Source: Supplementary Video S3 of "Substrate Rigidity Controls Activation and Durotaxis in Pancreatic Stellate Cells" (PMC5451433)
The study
The authors culture human primary pancreatic stellate cells on fibronectin-coated polyacrylamide gels of soft (1 kPa) or stiff (25 kPa) rigidity, and on gels where the two meet, and test whether stiffness affects the cells' activation state and migration.

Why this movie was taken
It is one of the drug and knockdown tests of cell movement at the soft-stiff boundary. The cells are treated with 50 µM blebbistatin, which inhibits myosin-II ATPase activity and cell contractility. Companion movies show a cell without this treatment and one with siRNA against focal adhesion kinase. Single panel, greyscale, transmitted light (phase contrast, 20x objective according to the methods), no fluorescent marker shown. The stiff side is on the left and the soft side on the right; the boundary is not marked in the frames. The movie is said to cover 6 h in 35 frames; the methods give one image every 15 min, which does not match exactly, so the frame interval is uncertain. No printed clock or scale bar.

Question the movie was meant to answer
When myosin-II is inhibited, does a stellate cell at a soft-stiff boundary move, and if so in which direction?

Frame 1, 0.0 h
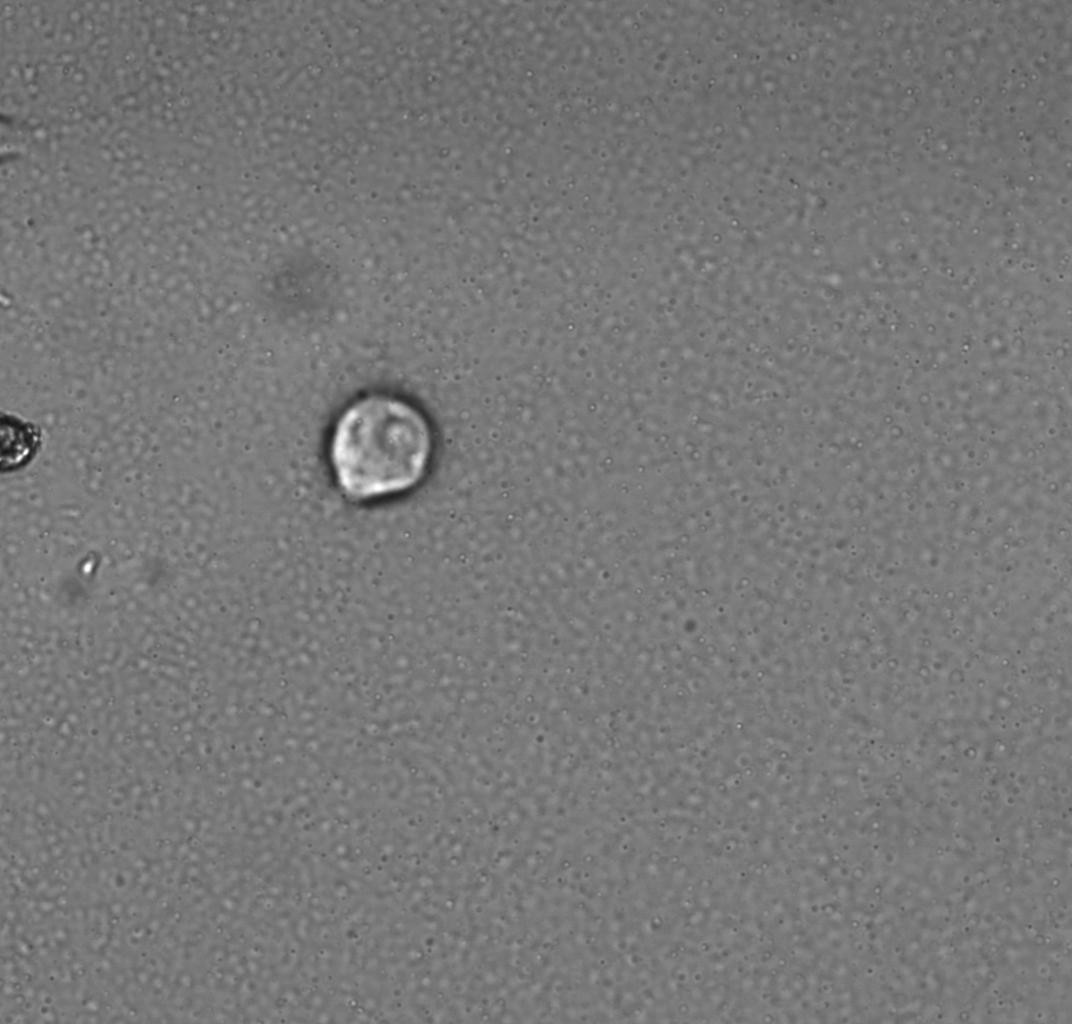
Pancreatic stellate cells are the pancreas's matrix-producing fibroblast-like cells; once activated, in fibrosis and pancreatic cancer, they become contractile and stiffen the tissue around them. Here one sits on a fibronectin-coated gel near a junction between stiff and soft matrix. Normally its integrins bind fibronectin, actin polymerisation pushes the front outward, and myosin-II pulls on actin anchored at the adhesions. A stiff gel resists that pull, so adhesions load and strengthen through proteins such as talin and focal adhesion kinase; a soft gel yields. In many mesenchymal cells this difference biases movement toward stiffness (durotaxis). Blebbistatin blocks the myosin-II ATPase, so the experiment asks whether the cell can still sense the boundary and move when it can barely pull.

At the start the cell is compact and unpolarised: its body is rounded and refractile, so it is probably thick and poorly spread, with no lamellipodium or trailing tail. One flattened margin ending in a blunt corner may mark local attachment, but adhesions are not visible. Weak contractility, soft gel or incomplete spreading could each explain this shape, and one frame cannot separate them. The cell has open gel around it; the only sizeable neighbour is a dark-rimmed body cut off by the field's stiff-side edge, which may be a cell or debris, so contact is unlikely to steer it.

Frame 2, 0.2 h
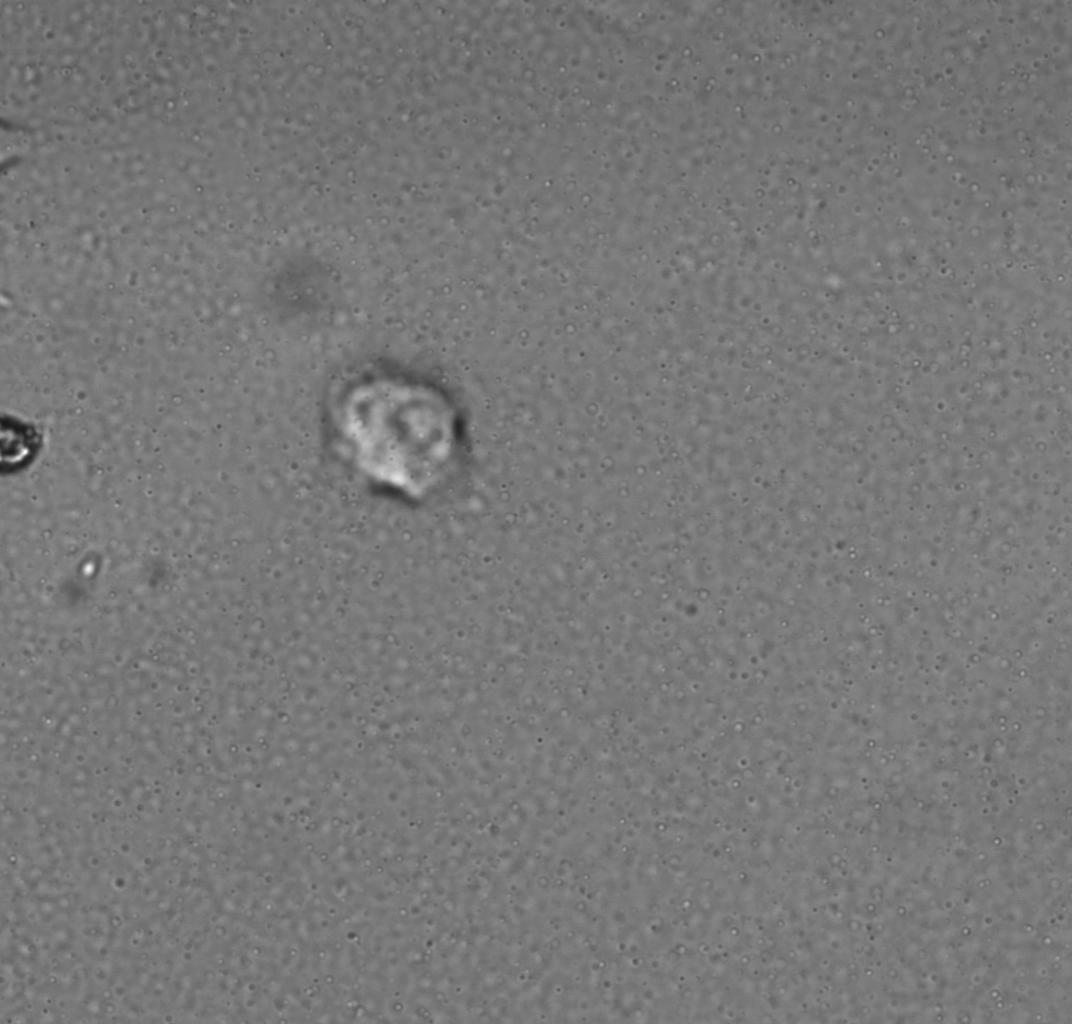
The cell is starting to flatten and spread on the fibronectin, which favours incomplete spreading as at least part of the reason for its round starting shape. Its smooth, strongly refractile rim has broken up, the outline is wider and irregular, and a faint low-contrast fringe now borders parts of the body, so the edge is probably thinning against the gel. Actin polymerisation, probably Arp2/3-driven, can push such an edge out without myosin-II; in other fibroblast-like cells, blebbistatin even eases spreading by lowering cortical tension. The drug's effect cannot be separated here from ordinary spreading after attachment.

The body has also shifted slightly toward the soft side, by a small fraction of its width, while marks on the gel stayed put. With no clear front or tail, this could be uneven spreading rather than migration. The blunt corner now lies further toward the soft side, so the earlier one was probably not a lasting anchor.

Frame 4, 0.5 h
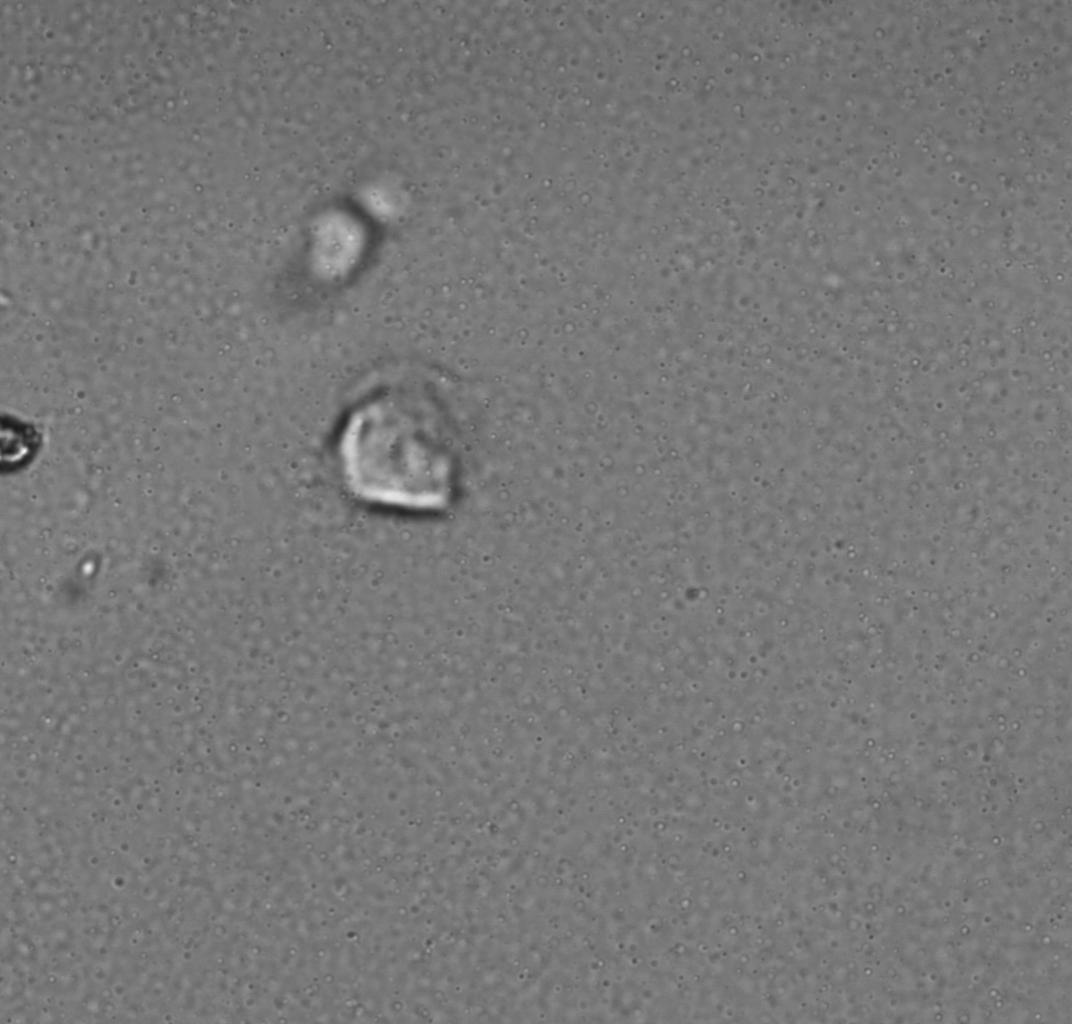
The cell spreads and then partly draws back in, so it can still remodel its edge under blebbistatin without holding a front. First it flattens into a broad, low-contrast disc, its widest so far, which supports ongoing spreading. Within about ten minutes its body compacts again, with thick, refractile, nearly straight margins on the stiff-facing side and one adjoining side, while a thin fringe remains on the opposite side. That fringe could be a lamella still pushed out by actin, or membrane left stuck as the body withdrew. The retraction probably reflects adhesions letting go and elastic recoil of cortex and membrane, though residual myosin-II activity is possible.

The body has shifted mainly across the stiff-soft axis, with no clear net gain toward either gel, so the earlier shift toward soft now looks more like edge fluctuation than migration. A rounded, out-of-focus body has arrived nearby, probably a floating cell or debris; it does not touch the cell.

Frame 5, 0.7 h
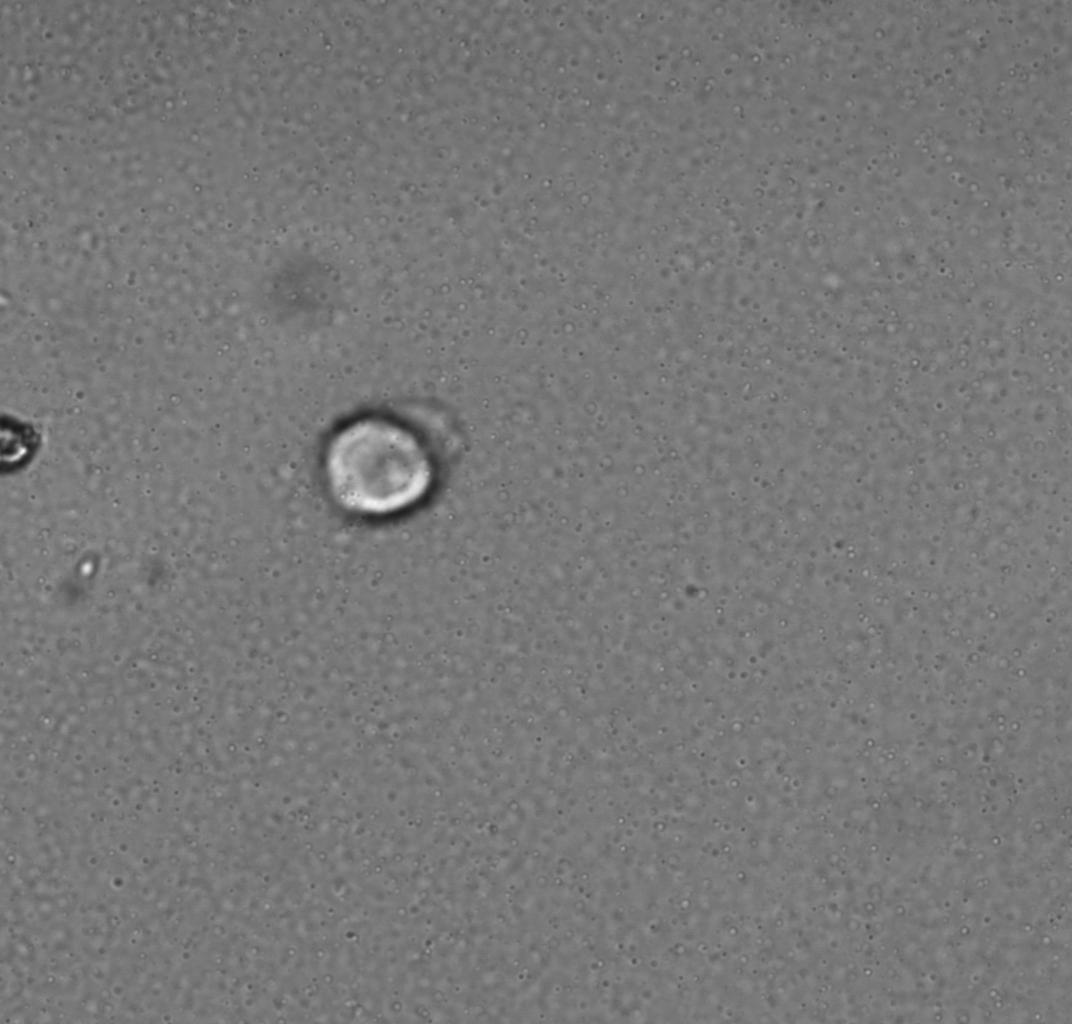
The cell has lost most of its spread area and rounded up again, so under blebbistatin it can flatten on fibronectin but has not kept that spread shape. The straight margins and corner are gone, and a smooth, thick, refractile rim now surrounds the body. Adhesions without myosin-II load probably mature poorly and release easily, letting elastic cortex and membrane recoil. Residual myosin-II activity, or rounding from stress, could do the same.

A thin fringe survives only along part of the soft-facing side. Its outer edge there has barely moved while the body drew away, which slightly favours membrane left attached over an advancing lamella, though a weak protrusion or bleb is possible.

The body's centre has shifted slightly toward the stiff side and along the boundary axis, by a small fraction of its width. With no front leading the shift, off-centre rounding explains it better than durotaxis. The nearby out-of-focus body has gone, supporting floating material.

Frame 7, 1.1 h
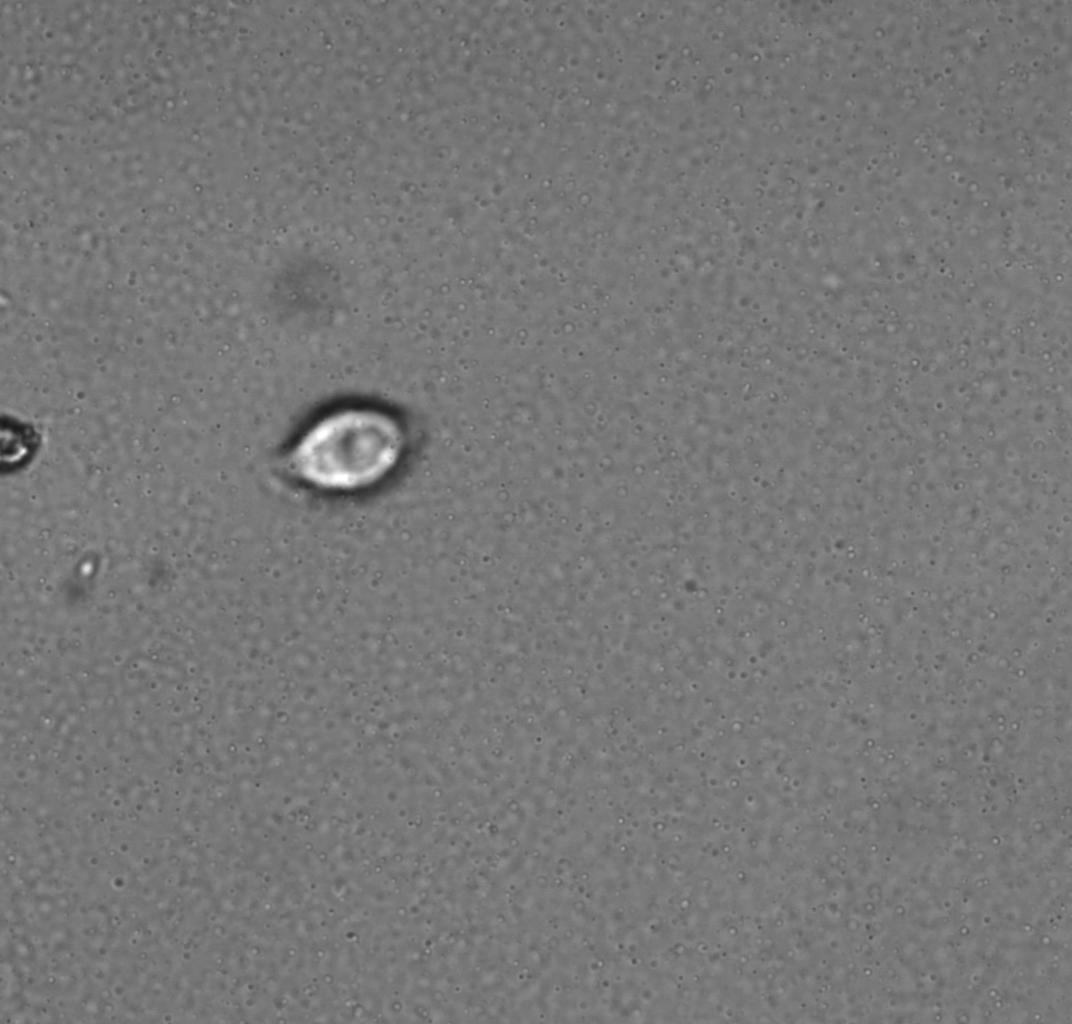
The cell is polarising, with its first clear body displacement towards the stiff gel. It first released the soft-facing fringe while still round, supporting the idea that this was membrane left attached as the body withdrew. It then narrowed into a teardrop tapering towards the stiff side, with a faint thin margin beyond the tip. Both ends moved that way, the body by roughly a quarter of its width while marks on the gel stayed put, so lopsided stretching alone does not explain it.

The tip probably marks a new actin-driven protrusion gripping fibronectin, with release of the soft-facing edge letting the body follow. Cells can advance by polymerisation and elastic recoil without much myosin-II; residual motor activity could also help pull. The still-thick, refractile body suggests weak spreading. Stiffness sensing is possible, but one short step from a cell whose edge has fluctuated before cannot separate durotaxis from random polarisation.

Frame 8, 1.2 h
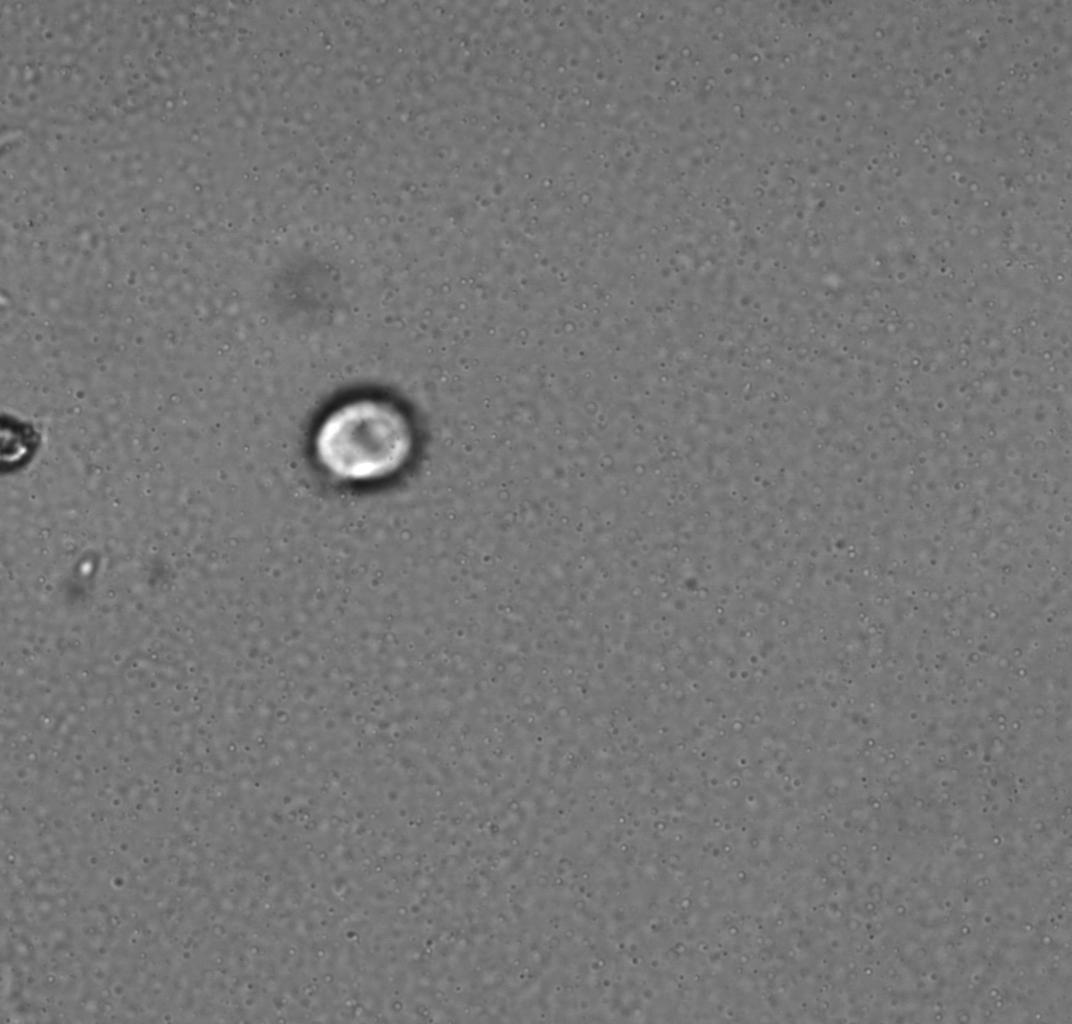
The cell has lost its polarity: it pulled in the stiff-facing tip and rounded up within one frame interval, so the earlier step toward stiff was a transient excursion rather than the start of sustained migration. The tip withdrew by about a third of the body's width, while the soft-facing edge moved outward only slightly. Most of the apparent shift back toward soft is therefore recoil of the tip, not a step led by a new front.

The tip adhesions probably let go before maturing, and tension stored in the stretched cortex and membrane drew the cytoplasm back. Without much myosin-II pull, adhesions get little of the load that normally strengthens them, so even stiff gel may offer no lasting grip. Residual motor activity could also have driven the withdrawal. The smooth, refractile rim resembles the rounding at 0.7 h, so the cell is now repeating cycles of extension and collapse, though without the untreated cell alongside, these cannot be pinned on the drug.

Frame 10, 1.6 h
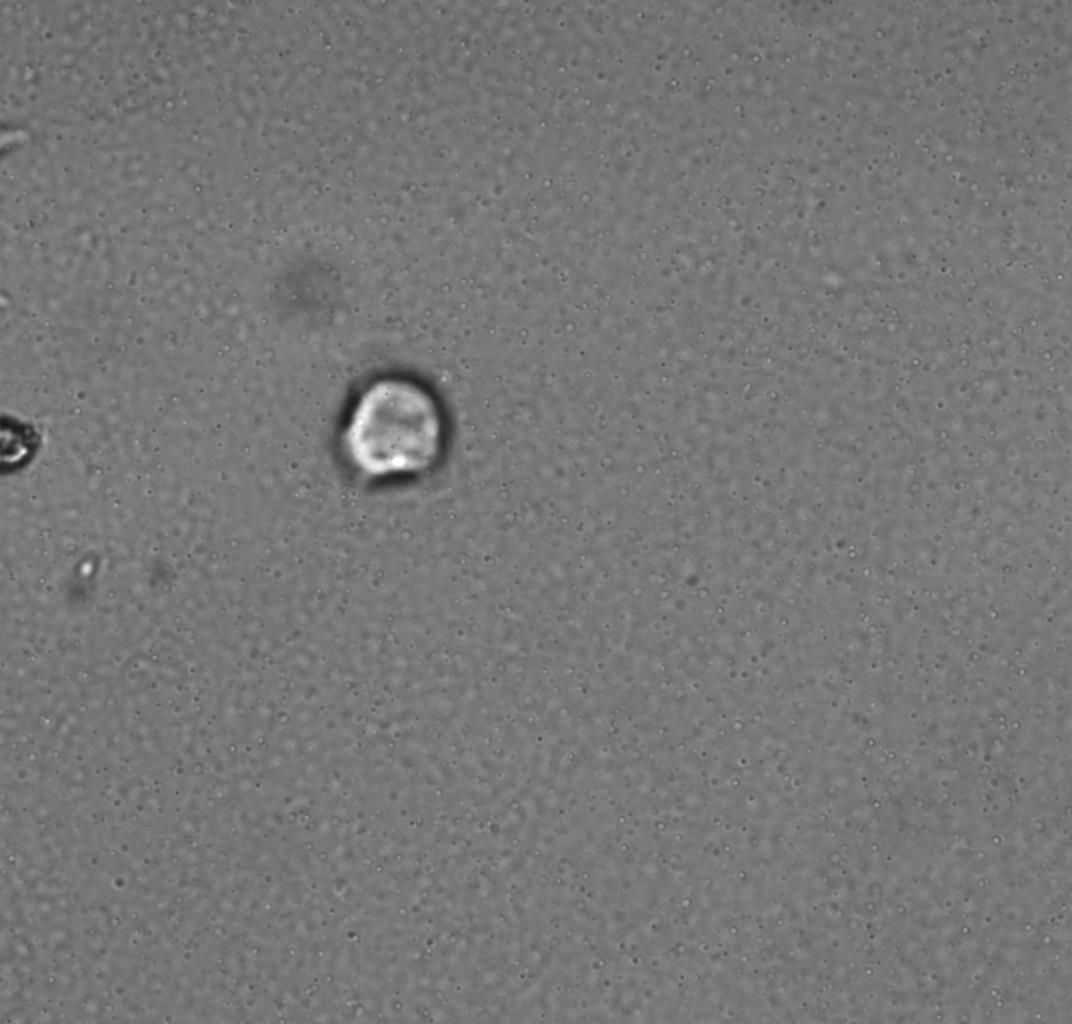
The cell moves toward the soft gel, and the shift now goes beyond recoil. Its stiff-facing and soft-facing edges both advance by about a third of a body width, in two similar steps, while marks on the gel stay put. Rounding alone would have drawn the edges together, so the body itself has been displaced, with a smaller component along the boundary axis.

A small point appears on the stiff-facing side midway, probably a trailing attachment being stretched. The cell then re-spreads modestly: it lengthens along the boundary axis, its refractile rim opens in places and one margin flattens, suggesting local thinning and adhesion.

No lamella leads on the soft-facing side. Actin pushing with little contractility, or a weakly held body rolling or being nudged, could each explain the move. Having stepped toward stiff and now toward soft, the cell shows no consistent stiffness bias so far, which would fit impaired durotaxis or simply random motility.

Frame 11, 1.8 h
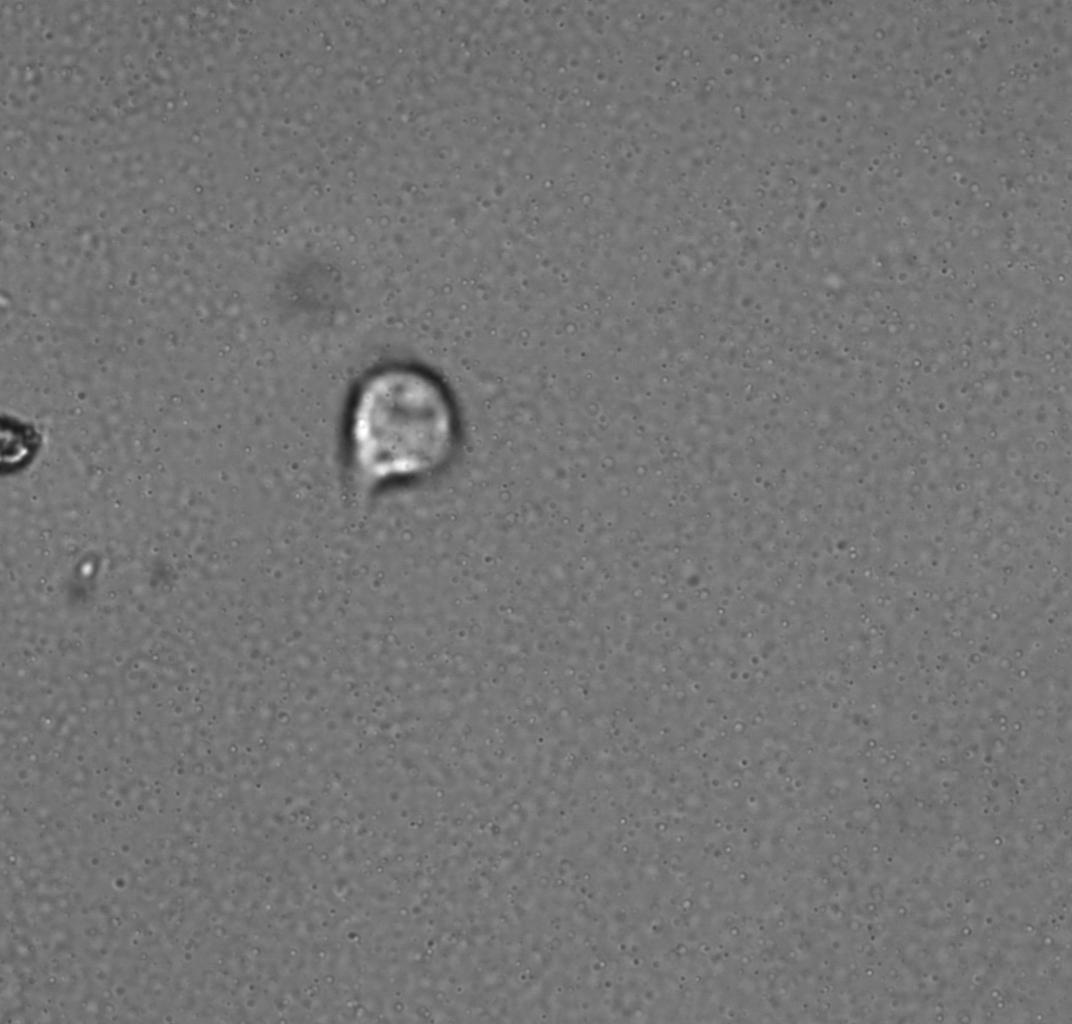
The cell spreads further while creeping toward the soft gel, and one corner stays behind, so it now has a weak front-rear shape. Its visible area grows by about a fifth, mostly along the boundary, as the rounded end advances and the refractile rim dims a little; the spreading begun in the previous interval is therefore continuing. Its stiff-facing and soft-facing edges have both shifted by about a tenth of a body width. At the opposite end, the stiff-facing corner has drawn out into a short, faint point that barely moved, and the stiff-facing margin beside it has straightened.

The point is probably a remaining adhesion holding membrane as the body moves away. That makes free rolling less likely, since a rolling cell would not keep one corner fixed. With myosin-II inhibited, the cell may have trouble pulling such a rear attachment loose, a known effect of blebbistatin in other cells, but one short tether cannot show that. No thin lamella leads and the rim is still refractile, so actin is probably pushing a thick margin outward while the grip stays weak. The continued shift toward soft argues against attraction to stiffness here, but is too small to show a preference.

